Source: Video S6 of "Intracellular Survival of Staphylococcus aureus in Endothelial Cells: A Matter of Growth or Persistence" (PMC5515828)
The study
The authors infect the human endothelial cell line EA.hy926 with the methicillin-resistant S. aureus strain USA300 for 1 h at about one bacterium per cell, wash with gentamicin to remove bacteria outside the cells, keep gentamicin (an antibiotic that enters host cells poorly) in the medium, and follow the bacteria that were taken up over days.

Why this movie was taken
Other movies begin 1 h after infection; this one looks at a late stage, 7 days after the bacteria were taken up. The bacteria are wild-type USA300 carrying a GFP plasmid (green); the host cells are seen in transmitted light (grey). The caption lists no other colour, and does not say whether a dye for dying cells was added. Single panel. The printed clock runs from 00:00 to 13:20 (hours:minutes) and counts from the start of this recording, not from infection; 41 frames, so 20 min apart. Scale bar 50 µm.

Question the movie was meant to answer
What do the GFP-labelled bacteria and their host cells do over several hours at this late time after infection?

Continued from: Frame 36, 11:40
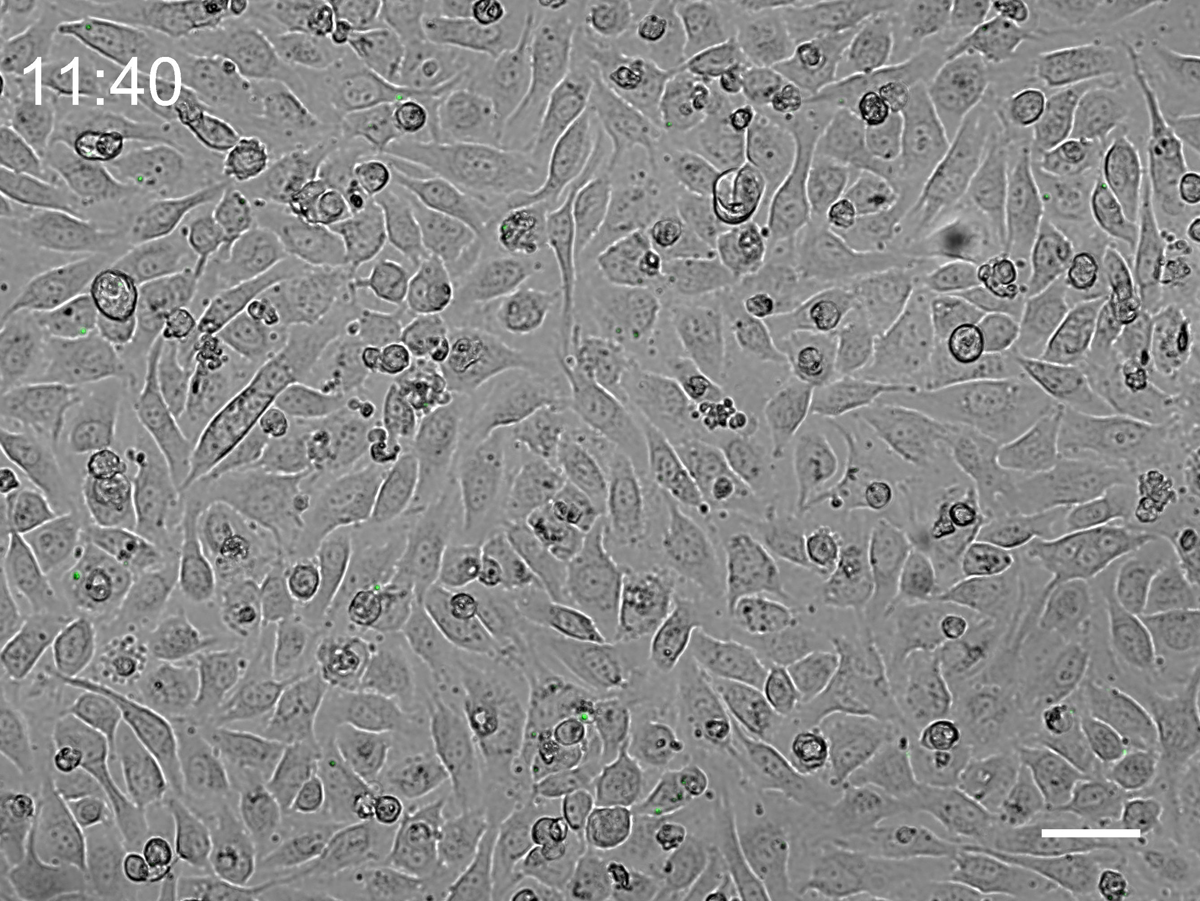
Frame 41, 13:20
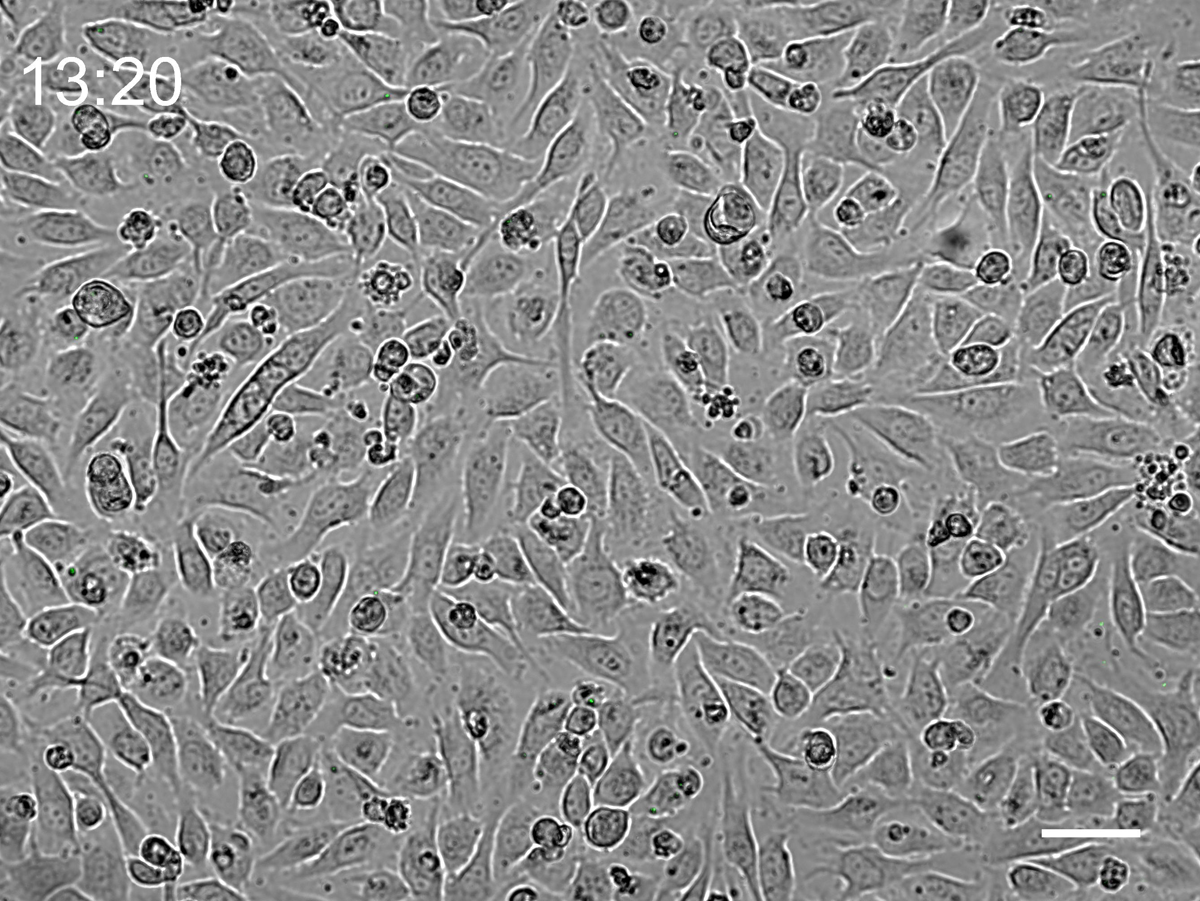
The bacteria stay contained to the end of the recording while host cells keep dying singly, a slow stalemate and not an outbreak. Over 13 h, no GFP point grows into a microcolony. Total GFP has been falling smoothly since early in the recording, and by 12:40 only about an eighth of the 01:40 signal is left. The further drop at 13:20 comes with a focus shift. Points in flat cells, rounded bodies and the elongated host low in the layer all dim, which fits bleaching or fading expression at least as well as killing. Two points by flat cells at the upper right persist beside intact hosts, although GFP alone cannot prove viability.

At the right edge, the blebbed cell loosens into separate spheres, as expected for apoptotic bodies coming apart. Left of centre, a cell without obvious GFP is rounded at 13:00 and a rosette of blebs at 13:20. At the upper left, a spindle cell withdraws from 12:00 and blebs by 13:00. Elsewhere, a lumpy body near the right smooths into a sphere by 13:00, and a bubbly one left of centre does so sooner. Blebbing therefore does not always lead to fragmentation, so my apoptosis label was too firm for some cells; bleb retraction or swelling after membrane failure would fit.

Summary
Endothelial cells that engulf S. aureus can destroy it, shelter it from gentamicin, or be killed when it escapes and multiplies. Seven days after uptake, this culture shows no bacterial outbreak. At 00:00, sparse GFP points and one irregular cluster lie among a largely continuous EA.hy926 layer and scattered rounded, probably dying cells. Over 13 h, enough for many doublings of free bacteria, no point grows into a microcolony; the cluster proves to be several points strung along one small, elongated host. A GFP-bearing particle travels about 200 µm between 01:40 and 03:20, probably on loose debris, while most points stay nearly fixed. Visible GFP declines smoothly from 01:40, halving about every 3.6 h to about a seventh at 11:40. The host layer stays closed and turns over. One GFP-bearing cell rounds and re-spreads (03:20–04:00), another cell divides (about 07:00), and cells without obvious GFP bleb singly near 08:40, 11:00 and 13:00–13:20, as in apoptosis, although other bubbly cells smooth again. Control of the bacteria, dormancy or bacterial death could each explain the lack of growth.

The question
The movie answers partly. It clearly shows that GFP-labelled bacteria do not visibly multiply or overrun the layer: compare 00:00, 03:20, 06:40, 10:00 and 13:20. In the paper's early recording, by contrast, GFP microcolonies fill single host cells within about five hours. In primary endothelial cells, USA300-lineage bacteria also seemed to stop replicating after a day and persisted in low numbers to day 6 (PMC7714425). Here, some GFP points stay with intact, flat cells at the upper right and in the elongated host, consistent with persistence, while most hosts remain spread and at least one divides. The movie does not show that the persisting bacteria are alive, because regrowth is never seen. Nor does it link host death to infection: the clearest blebbing events (08:20–08:40, 10:20–11:00, 12:40–13:20) lack obvious GFP, and no uninfected culture is shown. Single-plane imaging does not prove that each point is intracellular.

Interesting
First, GFP fades near-exponentially, in every long-lived point followed, whether in flat cells, rounded bodies or debris. That favours bleaching or a general loss of expression over killing by particular hosts; oxidants that bleach GFP inside phagosomes, as in neutrophils (PMC9900177), are another possibility. I am confident of the fall, not its cause. Unexposed control fields, and colony counts after host lysis with and without plasmid selection, would separate these.

Second, cells without obvious GFP bleb abruptly, some within 20 min. Toxin damage, plasmid-free bacteria or crowding could be responsible. I am confident of the blebbing, but only moderately of apoptosis, since a dividing cell and a re-spreading GFP-bearing cell also bleb and survive. Uninfected controls, a caspase reporter, a membrane-integrity dye and S. aureus antibody staining would test this.

Third, a round body with GFP on its rim lies within an angular cell's outline at 06:40. Its neighbour may have engulfed an infected corpse, which would move bacteria between hosts under gentamicin. Confidence is low, since overlap or a vacuole fits and the body later changes inconsistently with simple digestion. Confocal imaging with membrane and lysosome markers, in mixed host cells of two labels, would decide.

